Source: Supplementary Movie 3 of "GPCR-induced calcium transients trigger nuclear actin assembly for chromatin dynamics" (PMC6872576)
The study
The authors use live imaging of cultured mouse NIH3T3 fibroblasts to ask whether, and how, signals from outside the cell that act through G protein-coupled receptors and calcium affect actin inside the nucleus.

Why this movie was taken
It tests one receptor ligand, LPA (lysophosphatidic acid, a lipid abundant in serum), added at 20 µM at time zero. The cells stably express nAC-GFP (gray), an anti-actin nanobody with a nuclear localization sequence, which reports actin in the nucleus. They were also transfected with AC-mCherry-NES (red), an actin probe with a nuclear export signal, which reports actin in the cytoplasm; red brightness can differ between cells. Three panels show the same field: gray channel (left), red channel (middle), merge (right). Confocal live imaging at 37 °C, one frame every 4 s; the printed clock (min:s) runs from 00:00 to 03:52. Scale bar 10 µm. No untreated cells are shown in this movie.

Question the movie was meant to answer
Does the distribution of actin in the nucleus or the cytoplasm change after LPA is added, and if so when, where and in which cells?

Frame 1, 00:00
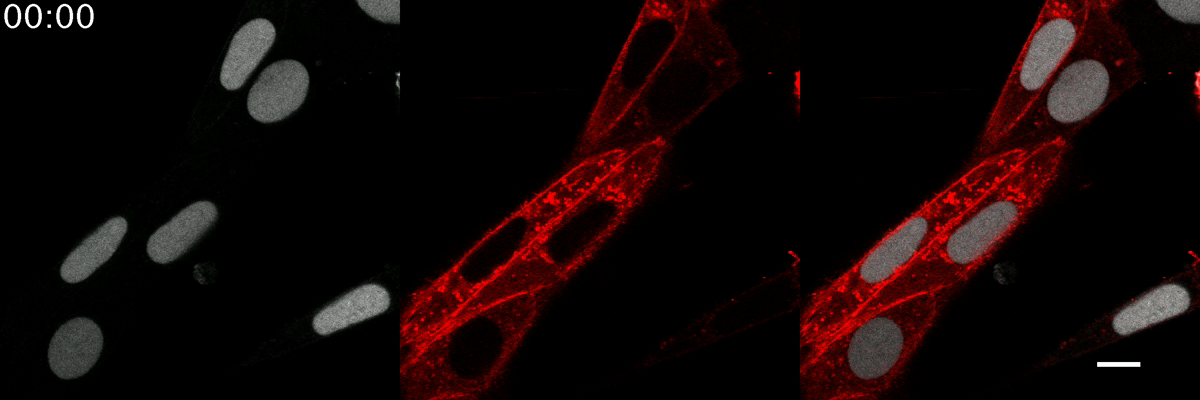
These fibroblasts keep actin in two compartments separated by the nuclear envelope, both supplied by exchange between monomers and filaments. In the cytoplasm, filaments form the cortex and contractile bundles. Nuclear actin is kept low by import and export and is mostly not in stable filaments. LPA is known to act through receptors coupled to Gq, G12/13 and Gi: Gq releases calcium from the ER through PLC and IP3, and G12/13 activates RhoA, which drives formins and myosin. Calcium can enter the nucleus, and in other studies it activates the formin INF2 at the ER and nuclear envelope. The experiment asks whether a signal received at the plasma membrane reaches nuclear actin within seconds to minutes.

At time zero, the nuclei look unstimulated: nAC-GFP fills each smooth oval almost evenly, with no evident filaments or bright rim. That fits mainly monomeric or short, dispersed actin, although unbound probe would look the same. AC-mCherry-NES is excluded from the nuclei and marks cortical actin along cell edges and contacts, with fine spikes at some margins and puncta clustered around the nuclei, perhaps actin on vesicles or probe aggregates. The isolated cell at lower right has little cytoplasmic probe, so its cytoplasmic response will be hard to read.

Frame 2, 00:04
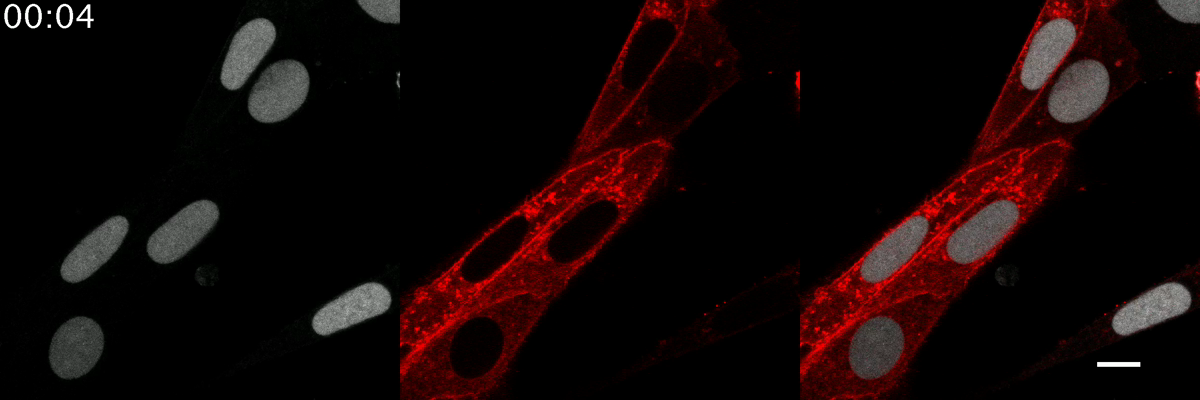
Cytoplasmic actin may already be leaving the cortex, while nuclear actin has not clearly responded. AC-mCherry-NES drops along the contact and upper margin of the central cells and more steeply along the curved border of the lowest cell, while the upper pair's outer margin and the total signal hold. A loss at particular borders fits disassembly of cortical actin, which in other cells follows calcium within seconds (PMC5140269). Some of the change is optical: the edge of the right-hand central nucleus sharpens at the same moment, so the section has moved there, perhaps as the ligand was added, and the rearranged puncta cannot be read safely. One step cannot settle how much of the loss is biological.

Inside the nuclei, nAC-GFP stays almost even, with no bright rim and at most a faint trace in the isolated cell, and the nuclear shapes hold. Four seconds may be too short, since LPA must reach the receptors and Gq must raise IP3 before the ER releases calcium. In other cells that lag is often several seconds, so an unchanged nucleus does not argue against a response.

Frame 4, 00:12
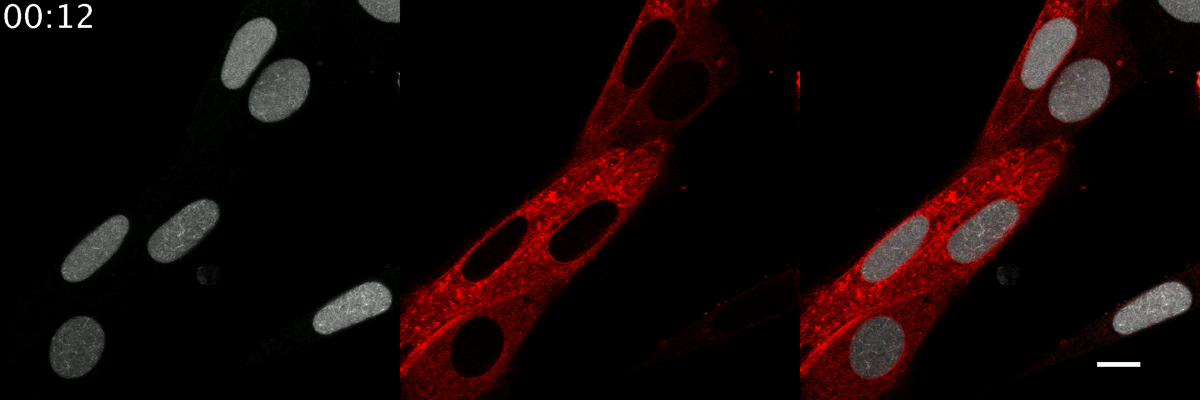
Actin is now assembling inside most of these nuclei, so the LPA signal has crossed from the plasma membrane within 8 to 12 seconds. nAC-GFP gathers into short filaments and spots at 00:08, most clearly in the right-hand central and lowest nuclei and also in the isolated one. By 00:12 the right-hand central and lowest nuclei hold branching meshes and the rounder nucleus of the upper pair is dotted with bright spots. The central left nucleus forms one short strand at the same time, so it responds weakly rather than late, and its elongated upper neighbour stays nearly even. Assembly this fast, with nuclear shape and brightness barely changed, fits polymerization of resident actin; brightness alone cannot exclude actin import, because the probe carries its own nuclear localization signal. Calcium-activated INF2 is a strong candidate, since in NIH3T3 cells calcium-triggered nuclear assembly needs INF2 and its envelope partner SUN2 (PMC11549082), but neither is imaged.

In the cytoplasm, AC-mCherry-NES keeps fading from the contacts and margins of the central and lowest cells, while signal between them evens out and strengthens around several nuclei. This resembles the calcium-driven shift from cortex to ER and nuclear envelope known in other cells (PMC5140269).

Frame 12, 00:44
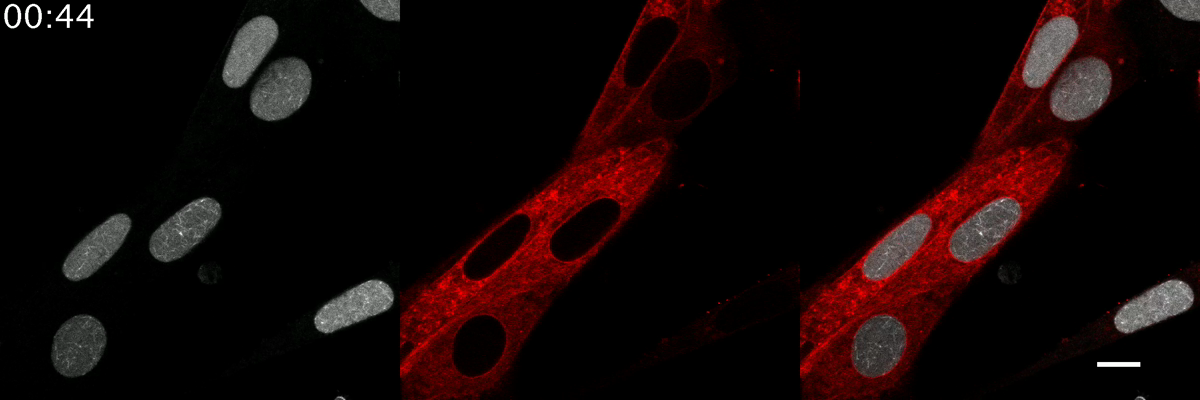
Nuclear actin keeps reorganizing rather than dissolving after the first burst. In the right-hand central nucleus, the fine mesh gradually becomes brighter strands and spots while nAC-GFP between them looks dimmer. This fits resident actin and probe collecting onto filaments that lengthen, bundle or cross-link, though bundling cannot be resolved here. The lowest and rounder upper nuclei show thinner strands and spots, and the isolated one gains a straight strand near one end. The central left nucleus, still a weaker responder, builds a branched strand in its lower half by about 00:36. The elongated upper one only becomes slightly grainier, perhaps because its calcium rise or formin level is lower. The rounder nucleus also loses nAC-GFP along the side facing its elongated neighbour, where its surface may be folding or tilting out of the section.

Outside the nuclei, AC-mCherry-NES forms a rim around the lowest and rounder upper nuclei that grows from about 00:16, and a sharper one around the central nuclei from about 00:28, as the puncta soften into a finer meshwork. Actin assembly on the cytoplasmic side of the envelope and on the ER, probably by INF2, would explain this. Most central borders are at their weakest, but the upper pair's margins and contact line look slightly stronger.

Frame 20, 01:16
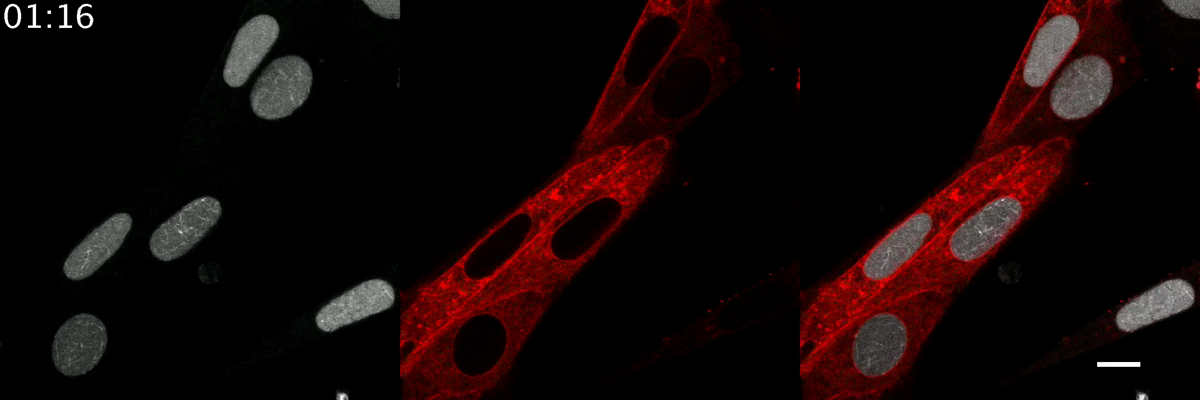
Cytoplasmic actin is now moving back toward the cortex while filaments persist in most nuclei, so the cortex begins to recover first. From about 00:56, AC-mCherry-NES gradually redraws the contact line between the central cells, then their upper margin and tip. By 01:16 fine spikes show at some edges, and the rim around the central nuclei is weaker. This suggests that perinuclear filaments are disassembling as the calcium signal declines. In other cells, such a reversal is explained by cortical nucleators that stay active and win back monomers once INF2 switches off, and blocking Rho or ROCK did not alter the reaction (PMC5140269). Neither calcium nor INF2 is imaged.

Inside the right-hand central nucleus, nAC-GFP still marks bright strands and a persistent spot; the strands that shift or dim at 01:12 do so with a small focus step, so that change is not evidence of turnover. The central left nucleus's branched strand brightens around 01:04 and remains at 01:16. Strands in the lowest nucleus begin to thin, and the isolated nucleus becomes smoother except for the straight strand near one end, so disassembly has probably started in these two. Nuclear filament lifetime therefore varies between cells, perhaps with local formin activity or cofilin-driven turnover.

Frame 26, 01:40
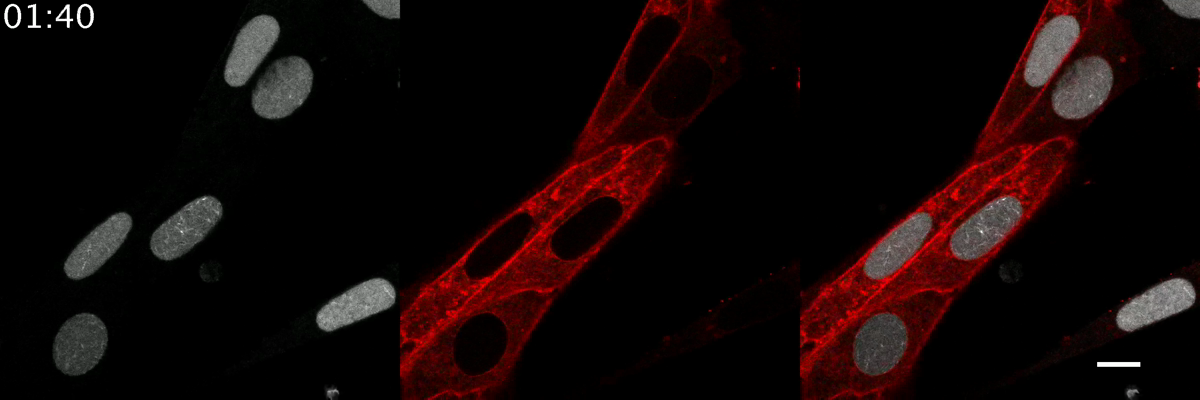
Cortical actin keeps rebuilding while the nuclear filaments thin slowly, at a pace that differs between cells. AC-mCherry-NES steadily strengthens along the contact between the central cells, which is a continuous line by about 01:28. The curved upper border of the lowest cell and the central cells' outer margins also sharpen, as the perinuclear rim weakens further. A gradual gain along several borders supports new cortical assembly, probably from monomers released inside the cell. By 01:40 these borders have regained roughly half to two thirds of the contrast they lost, and brighter clusters remain between them, so the return is incomplete.

In the central left nucleus, the branched nAC-GFP strand dims a little from about 01:20 but stays distinct at 01:40. Strands in the lowest nucleus also dim, while the right-hand central nucleus holds its bright spot and several strands, so its filaments are either more stable or still being renewed. The slow loss in place fits depolymerization, perhaps by cofilin once formin activity falls. In the rounder upper nucleus, filaments fade and the side facing its elongated neighbour again loses nAC-GFP after about 01:24, as if the envelope were indented there or the nuclear surface were leaving the section.

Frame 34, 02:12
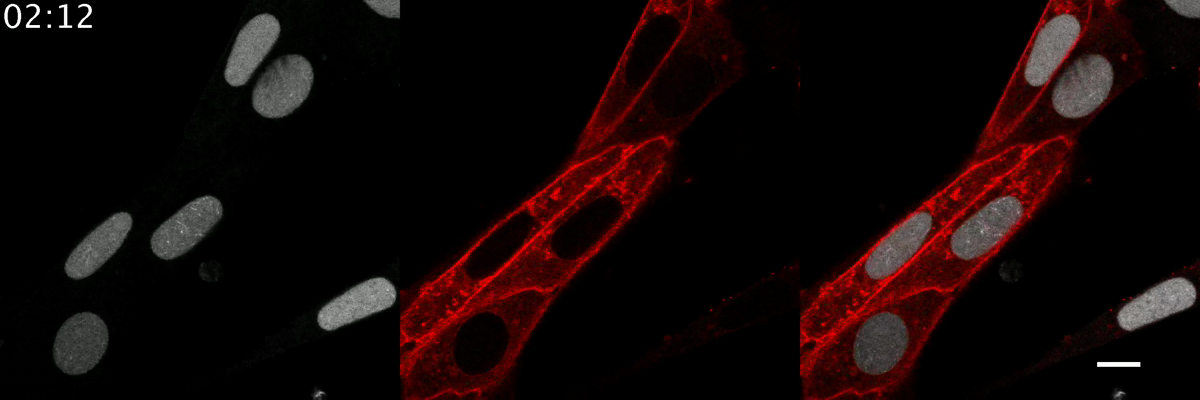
Nuclear filaments now lose much of their contrast, about two minutes after LPA, but the two central nuclei have not cleared. In the right-hand one, the many nAC-GFP strands drop to a few by 02:12, with a bright pair still crossing near the middle and spots around it; more than half of its filament contrast has gone. The central left nucleus still carries its branched strand, now shorter. The lowest nucleus is nearly even again. The strongest responder therefore keeps the most filament, which would follow if assembly has fallen below cofilin-driven turnover everywhere but more filament was built there. The rounder upper nucleus has also lost most filaments, and the pale patch on its side resolves into narrow grooves without nAC-GFP by 02:12. Folds of the nuclear envelope would exclude the probe this way, although a tilt of the nucleus could bring existing folds into the section.

The cytoplasm continues its return to the cortex. AC-mCherry-NES tightens into a thin continuous line along the central cells' contact and upper margin, while the signal between them becomes less diffuse and distinct puncta and clusters stand out near the nuclei, as at time zero. Falling calcium would explain this, but it is not imaged.

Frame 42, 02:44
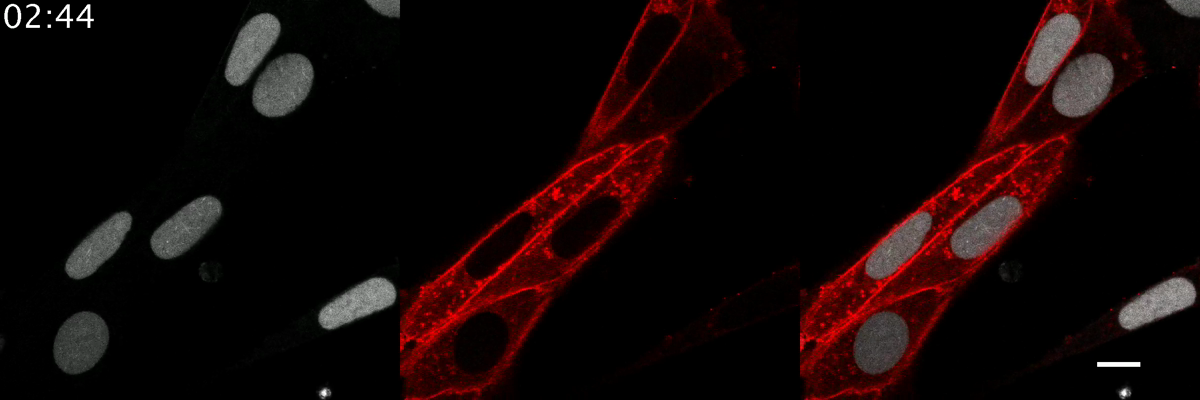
Nuclear filaments keep disassembling, leaving only small remnants in the central nuclei. In the right-hand one, nAC-GFP strands and spots stay distinct until about 02:28, then thin and break up, leaving a fine crossed strand and a few specks by 02:44. The central left nucleus keeps a short strand in its lower half that changes shape from frame to frame. Loss in place, without a wave from one side, fits filaments that are no longer being renewed, probably because formin activity has fallen while cofilin-driven severing continues. The elongated upper nucleus and the lowest one show no new assembly, so there is no sign of a second burst. In the rounder upper nucleus, the grooves without nAC-GFP stay visible to about 02:28 and are much fainter by 02:44, so they are reversible or have moved out of the section.

In the cytoplasm, the cortex looks close to a plateau. AC-mCherry-NES holds its continuous line along the central contact and margin, while puncta near the nuclei stand out a little more sharply against a dimmer background, perhaps actin on vesicles as perinuclear filaments clear. The outer edge of the right-hand central cell fades and its nuclear edge blurs together, so that local loss is probably a focus drift.

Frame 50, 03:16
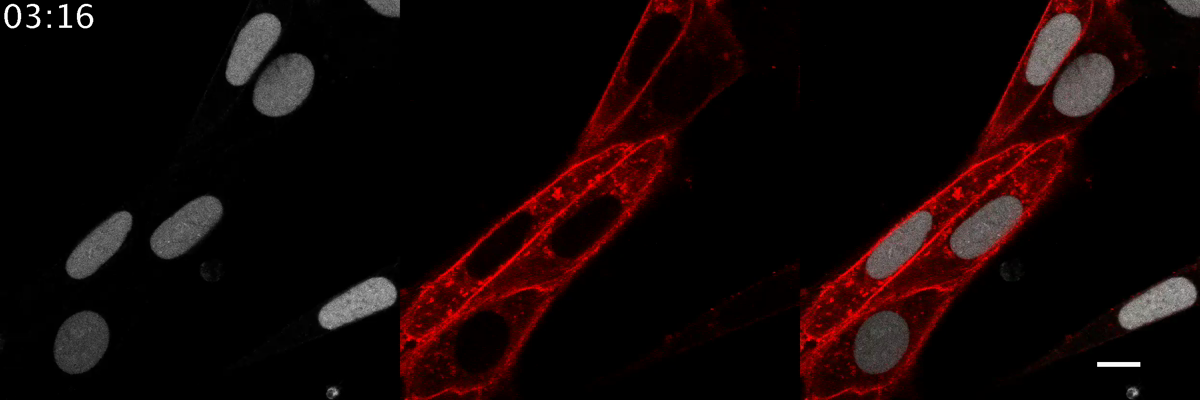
The nuclei are in a slow tail of clearance, with a small filament population outlasting the main burst. In the right-hand central nucleus, fine nAC-GFP strands are still distinct at 02:48 and shorter and fainter by 03:16, though not gone. The central left nucleus keeps a short strand in its lower half that shifts in shape and contrast, is sharp again around 03:08 to 03:12, and is still visible but shorter at 03:16. Such remnants could be filaments still being renewed at a low rate or ones that resist severing; some of the flicker may be thin strands drifting through the optical section. The lowest and upper nuclei show no sustained new filaments, so LPA still being present has not visibly triggered a second round, perhaps because receptors desensitize. The grooves in the rounder upper nucleus stay faint for most of the interval and begin to darken again near 03:16.

Cytoplasmic actin has barely changed: AC-mCherry-NES holds its lines along contacts and margins, and the larger clusters near the central nuclei stay in place. The cortex has therefore settled before the last nuclear filaments clear.

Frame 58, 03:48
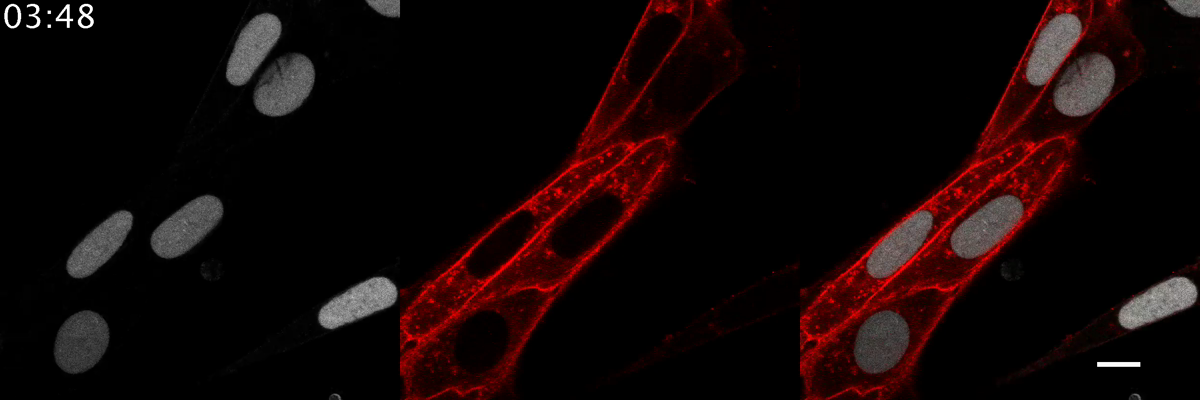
The grooves in the rounder nucleus of the upper pair return and deepen, apart from any filament assembly. From about 03:16, dark streaks that lack nAC-GFP darken in the part facing its elongated neighbour, where grooves had appeared and faded before, and by 03:48 they are a few distinct lines while the nuclear outline stays nearly oval. Folds of the nuclear envelope would exclude the nuclear probe this way. In epithelial cells, such wrinkles form and reverse as cell and nuclear shape change and can be induced by F-actin loss (PMC13650492), so altered tension or compression is a possible cause, though neither is measured. A slight tilt or rise of the nucleus could also bring existing folds into the optical section. The neighbouring nuclei stay smooth, so this is not a general response.

The nuclear filament tail continues to fade, but the right-hand central nucleus keeps a short nAC-GFP strand through 03:48, and the central left one loses most of its strand after about 03:28. The lowest nucleus gains one short strand near its envelope from about 03:28, a local event rather than a second burst. AC-mCherry-NES holds its cortical lines, while the largest clusters near the central nuclei break into smaller puncta, possibly vesicle-associated actin dispersing.

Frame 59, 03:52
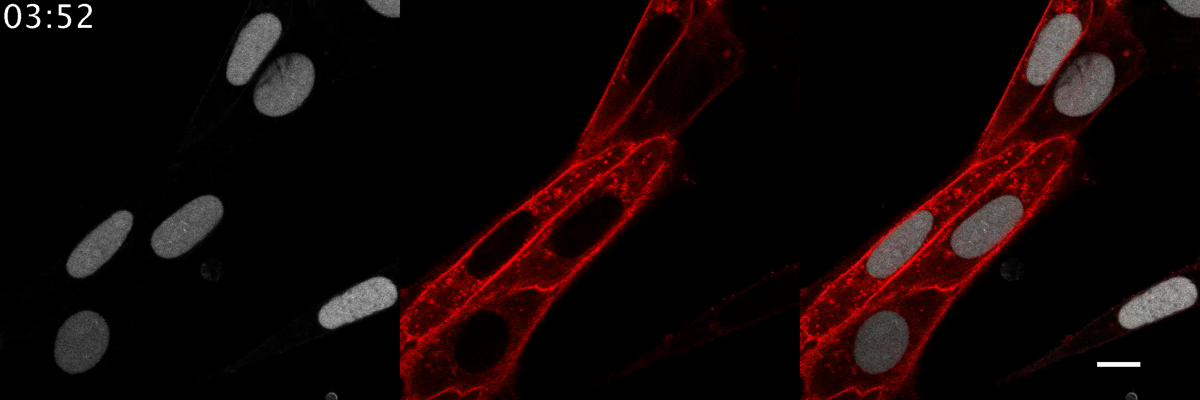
The system has nearly returned to its starting state, and little changes in these last four seconds. The right-hand central nucleus still holds a short nAC-GFP strand and a few specks, and the lowest one keeps its short strand near the envelope, so a few filaments outlast or follow the burst, either renewed slowly or resistant to severing. The grooves in the rounder upper nucleus persist, one looking slightly more curved, which fits a folded envelope better than passing noise. AC-mCherry-NES keeps its cortical lines while puncta shift slightly.

Over the whole movie, nuclear actin assembled within 8 to 12 seconds, varied in strength and lifetime between cells, and mostly cleared within minutes. Cytoplasmic actin left the cortex, gathered around the nuclei, then began returning before the nuclear filaments faded. A brief calcium pulse acting on INF2 probably links the two compartments, as in other studies (PMC5140269, PMC11549082), but calcium and INF2 are not imaged. Without untreated cells this movie alone cannot separate LPA from the effect of adding liquid, and fluid flow itself can trigger this calcium-driven shift in other cells (PMC5140269).

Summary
These fibroblasts keep separate nuclear and cytoplasmic actin pools, and both reorganized briefly after LPA was added. At 00:00, nAC-GFP was nearly even in the nuclei and AC-mCherry-NES marked cortical edges, contacts and puncta. The cortical signal of the central and lowest cells began to fall at 00:04, though a local focus change contributed. Nuclear filaments and spots appeared from 00:08 to 00:12. By 00:44 the right-hand central nucleus held bright strands, and cytoplasmic actin formed a diffuse meshwork with rims around several nuclei. Cortical lines returned from about 00:56, had recovered by about half at 01:30 to 01:40 and were near their plateau by 02:12 to 02:44. Nuclear contrast fell mainly between about 01:20 and 02:30, latest in the right-hand central nucleus, and small remnants lasted to 03:52.

LPA receptors coupled to Gq are known to release ER calcium. In other cells, calcium activates INF2 at the ER while cortical actin disassembles, and the shift reverses within minutes (PMC5140269). In NIH3T3 nuclei, calcium-triggered filaments need INF2 and SUN2 (PMC11549082). That route probably drives both responses, with filament turnover, perhaps by cofilin, and still-active cortical nucleators restoring the original state. None of these was imaged here.

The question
Yes, actin distribution changes in both compartments. Nuclear filaments form within 8 to 12 seconds, most strongly in the right-hand central nucleus and next in the lowest; the isolated and rounder upper nuclei also respond, the central left nucleus starts at the same time but more weakly, and the elongated upper one changes least. Cytoplasmic actin shifts from the cortex toward the nuclei, clearest in the central and lowest cells, then returns. Frames 00:00, 00:12, 00:44, 01:40 and 03:16 show this sequence. The movie answers when, where and in which cells clearly for the nuclei and central cytoplasm, but poorly for the isolated cell's dim cytoplasm. It answers causation only partly, because no untreated or vehicle-treated cells are shown. A companion movie from this study shows the same two-compartment sequence after a calcium ionophore, which supports calcium as a sufficient trigger but does not isolate LPA.

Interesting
First, the cortex starts to recover at about 00:56, while the right-hand central nucleus's filaments are still near their peak, and reaches half recovery some 20 to 30 seconds before that nucleus loses half its filament contrast. In the other nuclei the two recoveries are closer together. Nuclear filaments may turn over more slowly, or nuclear calcium may stay raised longer. I am fairly sure of the order for that cell, but not of the cause. Imaging calcium separately in each compartment and perturbing cofilin in the nucleus would test this.

Second, neighbouring nuclei differ in strength and duration of assembly, though hardly in onset. In a companion LPA movie of control cells, only roughly a third of measurable nuclei gained clear filament texture. Receptor number, calcium release or formin level could differ, although one optical section may miss filaments. I am confident of the variation in this plane. Fast volumetric imaging with a calcium reporter, followed by INF2 staining of the same cells, would separate these explanations.

Third, the rounder upper nucleus loses nAC-GFP along one side from about 00:36, shows narrow grooves there around 02:12 to 02:28, nearly loses them by 02:44, and shows them again, deeper, from about 03:16. They may be envelope folds caused by changing tension or compression, and F-actin loss can wrinkle nuclei in other cells (PMC13650492). The link to LPA is uncertain, since only this nucleus shows them and the early shading vanished for a moment with a focus step at 01:12, so tilt may contribute. Imaging lamin in three dimensions, with vehicle controls and ROCK or myosin inhibition, would test this.

